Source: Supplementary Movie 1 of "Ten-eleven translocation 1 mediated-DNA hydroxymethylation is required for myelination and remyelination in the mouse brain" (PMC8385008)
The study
The authors delete Tet1 in the oligodendrocyte lineage of mice and examine oligodendrocyte development, myelin, gene expression and calcium signalling. Oligodendrocyte precursor cells (OPCs) are isolated from mouse pup cortex by immunopanning and cultured.

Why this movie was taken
It is the control recording, to be compared with a matching one of Tet1 mutant OPCs. Controls in the study are generally heterozygous littermates (Tet1 flox/+; Olig1-Cre). Cells are loaded with Fluo4 (green, brighter when free calcium inside the cell rises), in calcium-free solution according to the text, to look at calcium from internal stores. ATP (100 µM) is added directly to the bath; the methods say 30 s after the first image. The label changes from "Control" to "Control + ATP". Single panel, confocal microscope. The methods give 180 s of recording in total; the file has 180 frames, so probably about 1 s per frame, but no clock is printed. No scale bar is visible in the frames supplied.

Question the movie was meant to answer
How does Fluo4 signal in control OPCs behave before and after ATP is added, and in which cells?

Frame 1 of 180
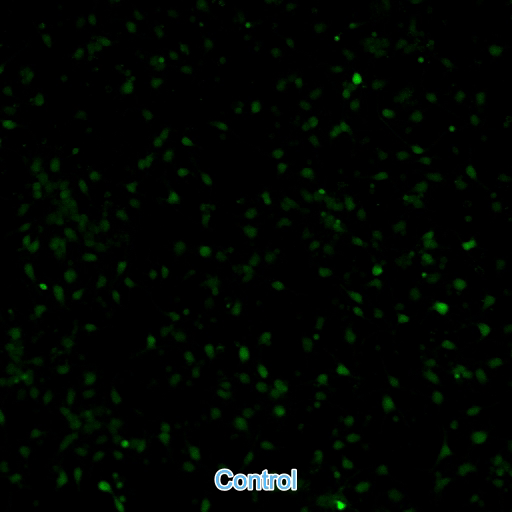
The cells are cortical oligodendrocyte precursors, the progenitors that later make myelin, and before ATP most of them appear to be holding cytosolic calcium low. Fluo4 is dim across nearly all of the oval or spindle-shaped cell bodies, a few of which taper into a thin process. In resting cells generally, SERCA pumps load calcium into the endoplasmic reticulum while plasma membrane pumps expel it, leaving a full store beside a low-calcium cytosol.

ATP will test whether that store can be released. In OPCs, as known from other work, ATP acts on Gq-coupled P2Y receptors, so phospholipase C makes IP3, which opens IP3 receptors on the ER. ATP can also open P2X channels, but with calcium-free solution outside they should admit little calcium, and store-operated entry should not sustain or refill the response. A rise would therefore point mainly to internal stores.

A few cells are already brighter than their neighbours. They may have higher resting calcium or be spontaneously active, but Fluo4 is not ratiometric, so greater dye loading or a thicker, rounded cell would look the same. Some small, round, bright bodies are probably dying cells or fragments. One frame cannot show whether any cell is fluctuating.

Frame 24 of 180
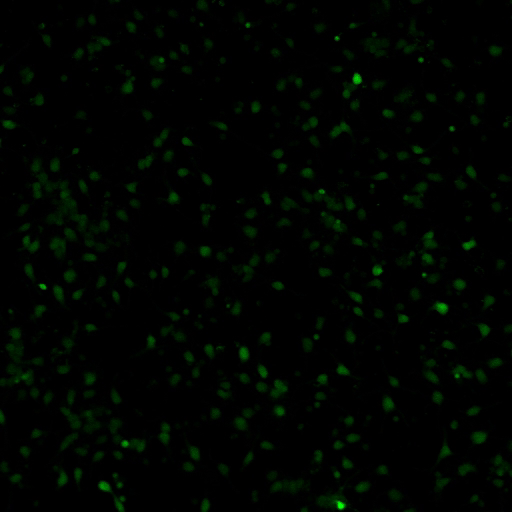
The OPCs are holding their calcium steady: over these roughly 24 s the typical cell body changes by only a few percent, no body shows a clear, lasting Fluo4 rise, and no wave passes between neighbours. Release and leak from the ER are therefore probably balanced by SERCA reuptake and export across the plasma membrane, even without external calcium. In cultured rat oligodendrocytes, taking away external calcium abolishes spontaneous calcium transients (PMC7438061), which would help to explain so quiet a baseline. Slow loss of calcium from the stores could still be under way, because Fluo4 reports the cytosol and not the ER.

Most of the brighter cells stay bright and their neighbours stay dim. That weakens the earlier idea that they are spontaneously active, and fits heavier dye loading, a rounder shape or steadily raised calcium. One exception is a bright cell toward the lower right, which loses about a tenth of its signal, perhaps because it is slowly clearing raised calcium. Small or very brief transients could still be missed.

The "Control" label has gone but the ATP label has not appeared, and at about 1 s per frame ATP is due near frame 30. This is best read as a stable baseline before ATP, not as a failure to respond.

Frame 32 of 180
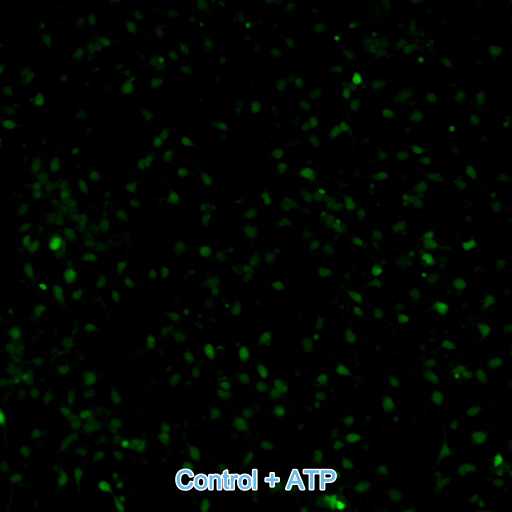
The first OPCs are now releasing calcium in response to ATP. The ATP label is on by frame 27, but nearly all cell bodies stay at baseline through frame 31. At frame 32 a handful of cells brighten abruptly, about two- to fourfold in one frame: one in the dense cluster at the left and others near the edges of the field. With little calcium outside, this sudden onset fits IP3 reaching the threshold at which IP3 receptors open and released calcium promotes further release.

Two cells did not wait for that moment. The early responder in the left-hand cluster had been climbing slowly since about frame 25, before the label, and a cell nearer the upper left since frame 28; both had risen by more than half by frame 31. They may have been spontaneously active, or touched by a trace of ATP or by the addition itself. In the cluster cell, the jump at frame 32 then comes on top of calcium that was already rising, which would sensitise its IP3 receptors.

The early responders are scattered among dim neighbours, so this does not look like a wave passing from cell to cell. ATP probably reaches the cells at different moments as it mixes, and they probably differ in P2Y receptors, IP3 sensitivity or store filling. Several cells and small round bodies that were already bright barely change, so high starting Fluo4 does not predict an early response.

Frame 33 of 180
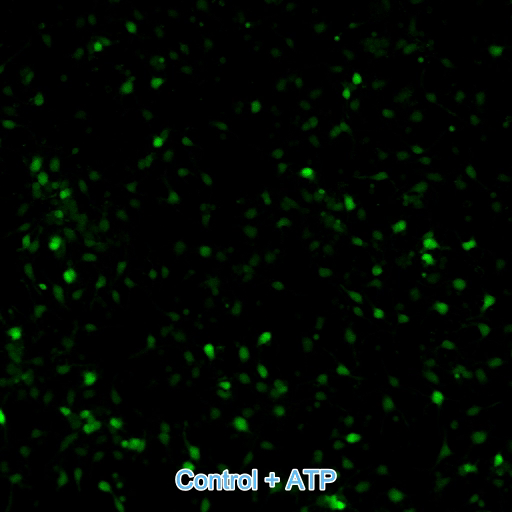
More OPCs are crossing the threshold for store release: about one in seven of the cells that will be followed here is now at least halfway up. Within about one frame, many bodies that were dim brighten clearly, including several in the clusters at the left and lower left, while others touching them stay near baseline. Fluo4 climbs this abruptly when IP3 receptors open together, since released calcium promotes further opening. Recruitment is still scattered, with no front moving from cell to cell, which fits each OPC answering bath ATP after its own delay.

Thin processes also become visible, some on cells whose bodies have barely brightened. In a spindle-shaped cell on the right and another cell at the lower left, the process has jumped sharply while the body has hardly left its resting signal. Calcium therefore appears to rise first in the processes of these cells, probably because their large membrane area for their volume lets IP3 build up quickly there.

Several small, round, bright bodies stay unchanged, which argues against a general brightness shift and fits dead cells or debris. Many OPCs have not yet responded, but it is too early to call them unresponsive.

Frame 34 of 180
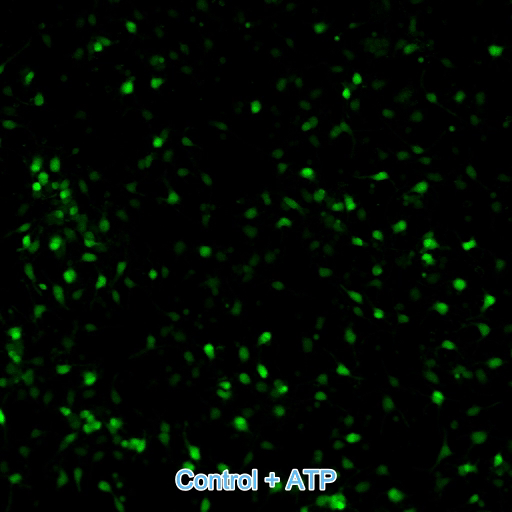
Store release is still spreading through the OPC population, with new cells switching on while earlier responders stay high. Within this frame, several dim bodies in and below the left-hand cluster brighten sharply, as do separate cells near the upper edge and right of centre. Some of their immediate neighbours stay near baseline, so calcium or IP3 passing through cell contacts is not needed to explain the pattern. Each OPC probably reaches its own IP3 threshold, although uneven ATP mixing could still contribute to the clustering.

Most cells that rose in the last two frames remain bright, with at most slight dimming in a few. In those cells, release is probably still roughly matching SERCA uptake and export, though slow dye unbinding could also hold the signal up.

The processes-first idea gains support: the cells on the right and at the lower left whose processes lit up a frame ago now brighten in their bodies, a lag of about 1 s. Calcium released in the process, or IP3 made there, probably reaches the body late because the body has more volume to fill. One newly active cell in the left cluster brightens in its body and short process together, so the lag is not resolved in every cell: at about 1 s per frame, a fast spread would be missed.

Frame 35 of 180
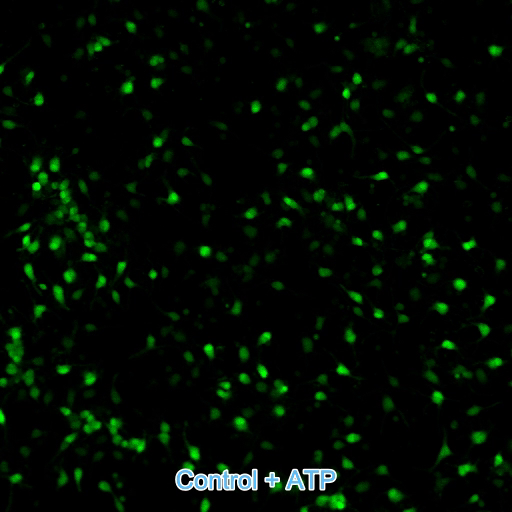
Store release is still recruiting OPCs, most densely in the groups along the left side. In the clump at the left edge, cells that were dim beside a bright neighbour light up together, and several just below them follow. More bodies also switch on in the upper-left cluster. Because isolated cells near the top and centre brighten in the same second, bath ATP reaching each cell remains the simplest explanation. Within the clumps, however, contact or ATP released by active neighbours could be helping, and these frames cannot separate that from shared ATP arrival.

Several spindle-shaped cells that were only moderately bright climb further, so the rise can take more than one frame. In these cells IP3 receptor release probably still outpaces SERCA uptake and export. Earlier responders mostly stay high, with no clear recovery yet.

Bodies in the centre lag most: well over half there remain dim, while more than half of the responders in the lower middle and along the left side are already up. The lagging cells may be slower, carry fewer P2Y receptors or hold less stored calcium, or ATP may reach the centre later.

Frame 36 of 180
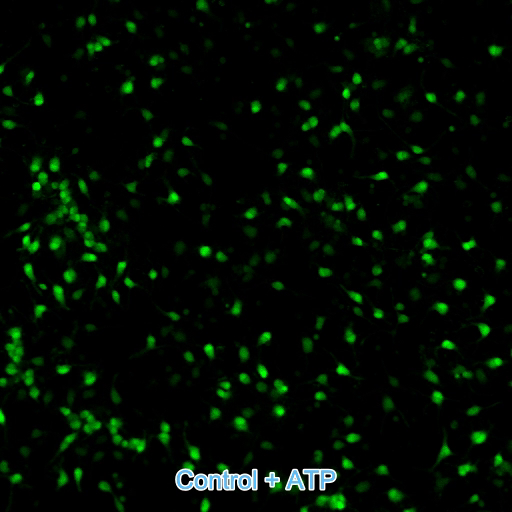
Store release is still recruiting OPCs, and some cells that had stayed dim prove to be slow rather than unresponsive. In the centre, a dim body beside a long-bright cell now rises. So do a compact group near the upper right, a pair near the top left and scattered single cells at both side edges. These sites are far apart and brighten within the same second, so ATP has probably reached most of the field. Differences in P2Y receptor number, IP3 production or store filling now probably explain much of the remaining delay.

Below the left-hand cluster, one OPC brightens in its body and adjoining process together. A thin process seems to link it to a cell that was already active, but one such pair cannot show signal transfer.

Earlier responders remain high, without clear recovery, so SERCA uptake and export have not yet visibly overtaken release. Several faint, broad bodies in the centre still do not respond; some may be out of focus or poorly loaded.

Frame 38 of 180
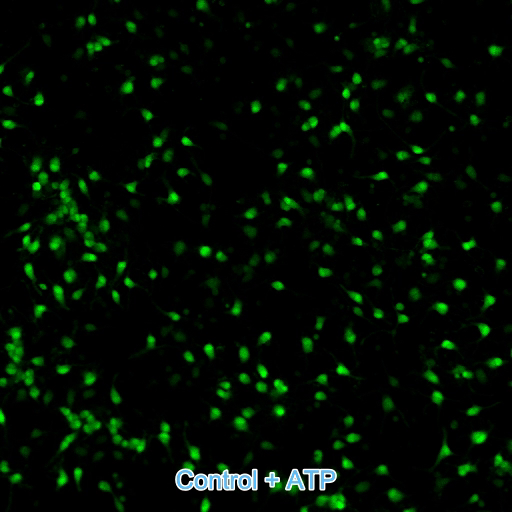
Store release is now reaching the slower OPCs, and it rises more gently in many of them. Over these two frames several dim or half-bright bodies in the centre and lower middle climb stepwise, and others brighten along the left side and near the upper right edge. A slower rise probably means weaker P2Y drive or less IP3, so fewer IP3 receptors open together; a smaller store or lighter dye loading would also flatten it.

Some of the broad, faint central bodies I noted as non-responding do rise modestly, so those cells were late. Their low final brightness could still reflect focus or loading.

Right of centre, one OPC brightens while a thin branched process beside it becomes clearer, with no visible lead by either.

Recruitment now adds fewer abrupt switch-ons. Some early responders dim very slightly, but none returns toward baseline, so SERCA uptake and export have at most begun to catch up.

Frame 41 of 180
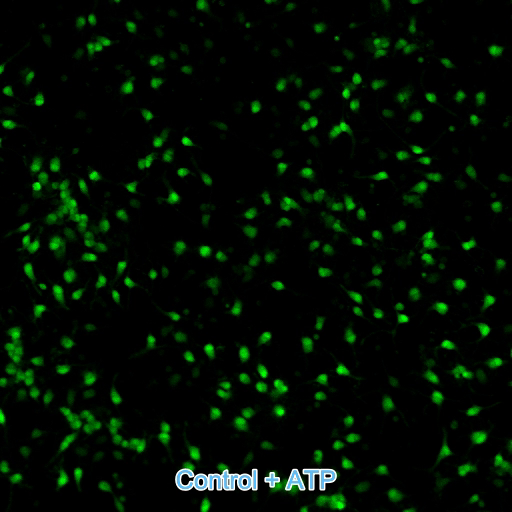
Store release is now in the tail of its recruitment: the slowest OPCs are switching on about 6 to 9 s after the first responders. A dim body beside a long-bright cell left of centre climbs over three successive frames to nearly its neighbour's brightness. Others in the centre and upper right, and one next to the left-hand cluster, do the same. These cells evidently had enough dye and a releasable store, so their earlier dimness was delay, probably from slower IP3 build-up. The late cells are scattered, with no front passing between them.

Clearance is already catching up. The summed Fluo4 signal of the field peaks at about frame 40, close to three times its resting value, because losses in early responders now cancel the gains of late ones. Fading is clearest at the lower end of the left-hand cluster: about a third of the responders on the left, but only about one in seven elsewhere, give back more than a tenth of their rise over these three frames. SERCA uptake and export have probably begun to exceed release in those cells, perhaps as IP3 receptors inactivate or stores run down. Most responders are still close to their peak, so recovery, like onset, seems set cell by cell. A minority of faint bodies remain almost unchanged; poor focus, light loading or a true lack of response remain possible.

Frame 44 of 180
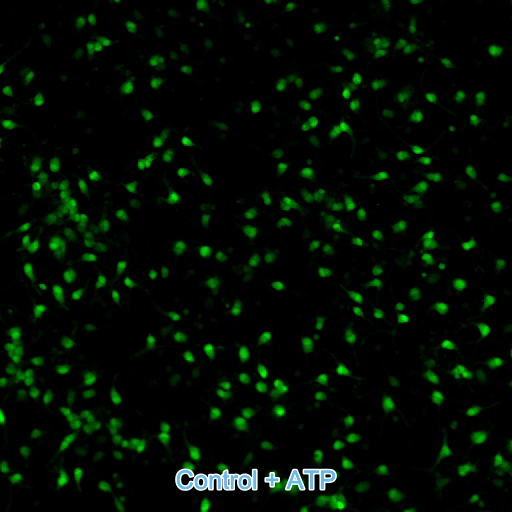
Recruitment has nearly finished and the OPC population has just passed its calcium peak: clearance by SERCA and the plasma membrane pumps now outweighs release in most cells. The typical responder is down to about four fifths of its peak rise, and about a third of responders lose more than a tenth of their rise over these three frames. There is no flat plateau, only a rounded top, so release in most cells probably lasts just a few seconds at full strength. With little external calcium to sustain it, that is what a burst from internal stores would give.

The stragglers are still climbing: several bodies left of centre and in the lower left, a few in the upper right and one at the right edge. They are scattered, and most rise gradually beside neighbours that are already fading, which again fits slow IP3 build-up in individual cells better than a signal passed between them.

One small, round body right of centre goes from faint to bright. It may be a small or partly out-of-focus cell with a working store, so not every body of that shape is inert debris.

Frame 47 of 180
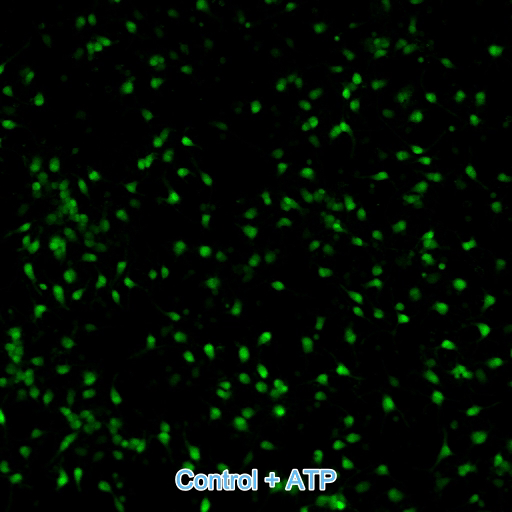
The OPC population is now in general decline: calcium clearance exceeds store release in most cells. About half of the responders lose more than a tenth of their rise over these three frames, nearly as strongly on the right as in and around the left-hand cluster, and the typical cell keeps about three quarters of its peak rise. SERCA uptake and export are probably gaining as IP3 receptors inactivate or stores run down, and any exported calcium is hard to replace with little calcium outside. Compact bodies that never responded hold their signal, so bleaching is not the main cause.

Recruitment has not quite ended. Just right of the left-hand cluster, one small OPC that lagged behind its bright neighbour climbs to nearly match it, about 15 s after the first responders. In the lower centre, one OPC that had risen at frame 33 and begun to sag turns upward again at about frame 46, the first clear second rise. Rise, decline and re-release therefore overlap within one population, which again fits timing set largely within each cell. The remaining faint bodies stay faint.

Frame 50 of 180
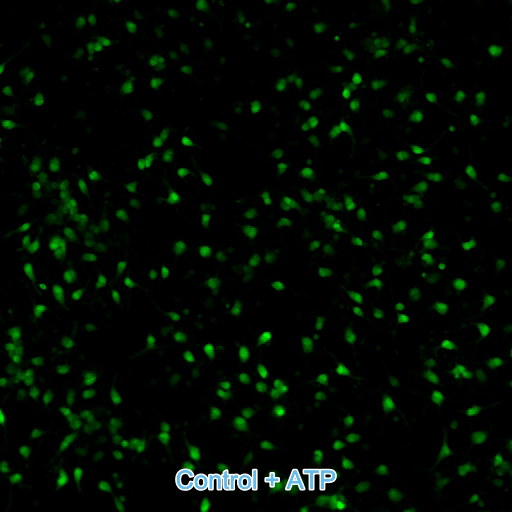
The OPC population is falling steadily from its calcium peak, as clearance outpaces store release across the field. Over these three frames about six in ten responders lose more than a tenth of their rise, on the right as well as in the left-hand and lower-left groups, and the typical cell is down to roughly two thirds of its peak rise. I see no strong new switch-on. Many cells rose within one or two frames but take many seconds to fall, as expected if IP3 receptors open together, then close or run short of stored calcium while pumps clear the cytosol steadily.

The exception is the OPC in the lower centre that turned upward a few seconds ago: it keeps climbing and is now brighter than at its first peak. It may still hold releasable calcium, or it may be failing to clear it.

In other cell types, strong agonist often gives one peak and a decline, whereas weaker stimulation gives repeated spikes, so 100 µM ATP is probably holding IP3 high in most of these cells. Some 18 s after the first responses, it is too early to exclude later oscillations.

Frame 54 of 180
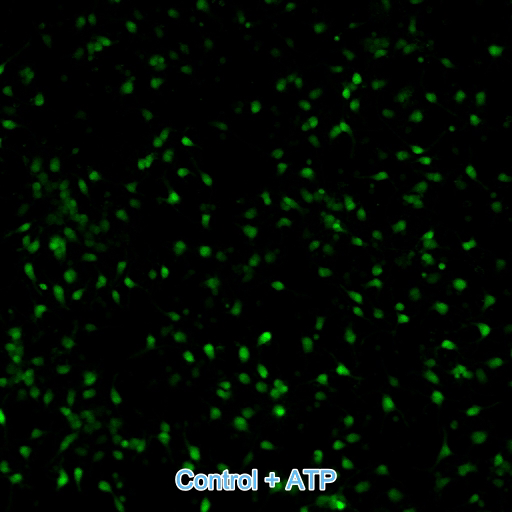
The OPCs are now recovering quickly, and calcium clearance clearly leads store release: the typical responder is at about half of its peak rise. Over these four frames most bodies lose more than a tenth of their rise, in the left-hand cluster most strongly but on the right as well. The lower-centre OPC that turned upward is the exception and has climbed to a new, higher level.

Several of the most faded cells lie where many early responders were. Across the field, cells that rose earlier also tend to reach half-recovery earlier, so each cell's decline seems to run partly from its own onset. Differences in pump activity or store size could add to the unevenness.

The smooth slope suggests that release is tapering and not stopping abruptly. P2Y receptor desensitisation, IP3 receptor inactivation and emptying stores could each cause this, and Fluo4 in the cytosol cannot tell them apart. About 22 s after the first responses, most responders are still around twice their resting signal.

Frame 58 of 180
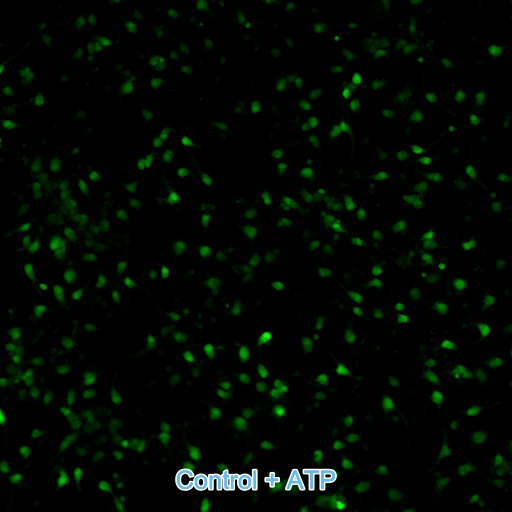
The OPCs keep recovering at a brisk pace: calcium clearance takes the typical cell from about half to little more than a third of its peak rise within these four frames. The fall is shared by the left-hand cluster, the lower-left groups, the lower middle and the right side, so SERCA and the plasma membrane pumps are winning almost everywhere. The one clear exception is the lower-centre OPC that rose a second time, which now stays at its higher level.

Small, compact bodies that were bright before ATP hold their signal to within a few percent while nearby responders fade, and nearly all of them are well below saturation. Bleaching or a focus shift therefore cannot explain the decline. The fading cells keep their shape and thin processes, so dye escaping from rupturing cells is unlikely.

About 26 s after the first responses, most OPCs are still clearly above rest, typically by nearly twofold. Some IP3-driven release may persist, but it is falling behind the pumps.

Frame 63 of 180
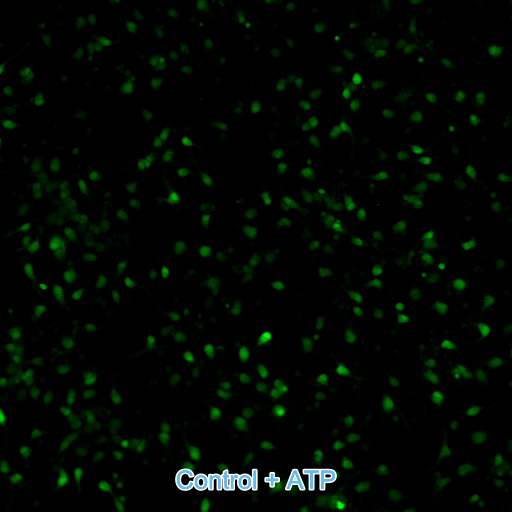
The OPCs are completing most of their recovery: the typical responder keeps only about a quarter of its peak rise, and calcium falls in parallel on the left, in the lower middle and on the right. No cell clearly switches on late. One lower-centre OPC stays high after its second rise. A cell to its left that had been fading has stopped and turned slightly upward, so release and clearance are again close to balance there.

The falling phase may partly reflect calcium cycling within each cell. If some IP3 receptors remain open, calcium that SERCA returns to the ER can leak out again, so the cytosol clears only as fast as plasma membrane pumps remove calcium from the cell. In other cell types, mitochondria also take up calcium during a peak and return it slowly, which could lengthen the tail here too. Fluo4 cannot distinguish these routes. About 31 s after the first responses there is still no population-wide oscillation.

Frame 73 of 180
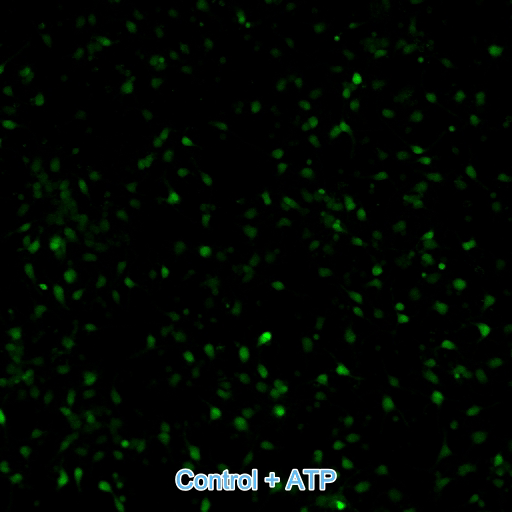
Most OPCs have nearly finished their calcium transient: about 41 s after the first responses the typical responder retains only about a tenth of its peak rise, and nearly half lie within a fifth of their resting signal. Calcium falls by a similar fraction across the field over these ten frames, including a spindle-shaped cell at the lower left that clearly dims, so the pumps have now cleared most of what the stores released. About a third of responders are still at least half as bright again as at rest, so cells differ in how fast they recover.

A few cells run against the trend. In the lower part of the field, several that had faded climb modestly again, and the lower-centre OPC stays fully bright. Their stores evidently still hold calcium that can be released.

For the rest, a single transient without repeats would fit sustained IP3 with stores too depleted to recharge, since oscillations generally need the ER to refill between releases, and in white matter glia refilling depends on store-operated entry from outside (PMC5585307), which a calcium-free bath denies. Surface enzymes can break down ATP, but they are unlikely to remove 100 µM from the whole bath this quickly, so receptor desensitisation or falling stores is a likelier cause.

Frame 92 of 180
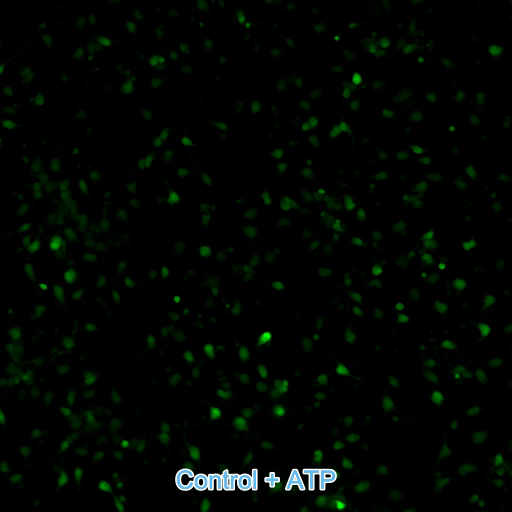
Most OPCs have now cleared their calcium back to rest, about 60 s after the first responses, while a few small groups release it again. Fluo4 in the typical responder is at its starting level by frame 92, and roughly seven in ten cells are within a fifth of it or below.

In one clump near the upper right, a body that had barely answered ATP more than triples its signal in a single frame at frame 79, then fades by about half. From about frame 83 a touching neighbour, which had responded to ATP and recovered, brightens in turn. A cell in the upper left also rises again between about frames 73 and 86. These exceptions show that some cells still hold releasable calcium, so depleted stores cannot apply to every cell. The order within the clump would fit ATP or another signal passing from the first cell to the next, but one pair cannot show it.

Left of centre, a small, round body that had been barely visible, and did not respond to ATP, becomes bright within about two frames around frame 91 without moving. Because it brightens in place over a faint outline, a sudden calcium rise in a poorly loaded or damaged cell is likelier than a fragment drifting into focus. Right of centre, another such faint body starts to brighten at frame 92.

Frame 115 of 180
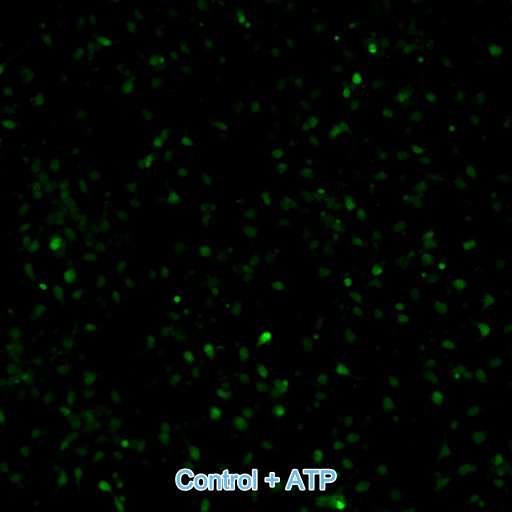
Most OPCs sit at or slightly below their resting Fluo4 level, with release and clearance balanced again, while a scattered few raise calcium a second time or late, about 80 s into the response. The small dip below rest may be bleaching, but it could also be real: in optic nerve glia, removing external calcium lowers cytosolic calcium (PMC5585307).

In the upper-right clump, the body that fired at frame 79 and then faded rises again, to a higher level by about frame 103, while its neighbour that was bright at frame 92 fades. This is a repeated transient in one cell, so its store had either partly refilled or not been emptied. A broad, faint cell nearby and a few bodies in the upper field left of the midline also end brighter; all of these had responded to ATP, so theirs are second releases. One cell in the upper left that was raised at frame 92 has dimmed. The cells are out of step, which fits local IP3 receptor re-excitation better than a shared stimulus.

Right of centre, the faint body that began to brighten at frame 92 climbs in place over a few seconds to about fifteen times its earlier signal and stays there. It had not answered ATP. Like the small body left of centre, which also stays bright, it shows no recovery, so failed calcium clearance or damage is more likely than a normal store release.

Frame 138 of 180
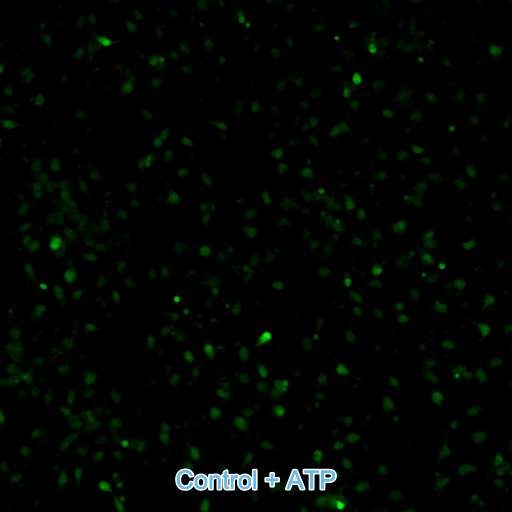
Most OPCs are at rest: the typical responder now lies slightly below its starting Fluo4 level and changes very little over these 23 frames, so the ATP response of the population is over. A few cells still break from this about 100 s after the first responses. One body right of centre, dim at frame 115, climbs from about frame 127 and stays up, and a spindle-shaped cell toward the upper left brightens strongly by about frame 130. Both had responded to ATP and partly or fully recovered, so these are second releases. They are far apart, so a signal passed directly between them is unlikely, and ATP remaining in the bath may let individual stores partly reload and release again.

The broad, faint cell near the upper right that was raised at frame 115 has fallen back, and the bright body in the nearby clump has dimmed. Such late rises can therefore reverse, which favours release followed by clearance over lasting damage in those cells.

Left of centre, a second small, round body, near the one that lit up earlier and faintly visible throughout, brightens by about half from around frame 120. It had not responded to ATP, so a failing cell is as likely as a healthy one firing.

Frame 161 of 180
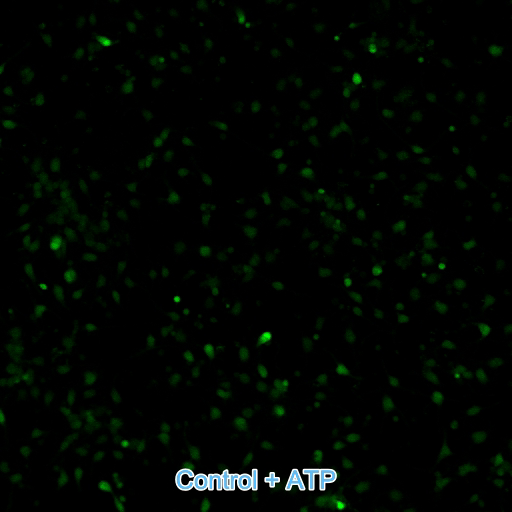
Most OPCs remain at rest, with Fluo4 nearly constant across the field over these 23 frames and slightly below its starting level. About 130 s after the first responses, there is no sign that the population is still releasing stored calcium: ordinary leak from the ER and pump activity are enough to explain a flat signal at this level, and some bleaching probably adds to the small shortfall.

Several of the cells that rose again are now falling back. One cell near the right edge dims clearly, as does part of a small clump toward the upper left, and a body in the upper-right clump dims slightly, while cells around them hold steady. Such local falls fit clearance after separate releases better than bleaching. The spindle-shaped cell at the upper left goes on brightening a little, so its late rise has not reversed.

New rises are few and weak: two dim cells on the two sides of the field roughly double, and low on the right of centre a small, faint body just begins to brighten near the end. That body could be a weak late response or a failing cell.

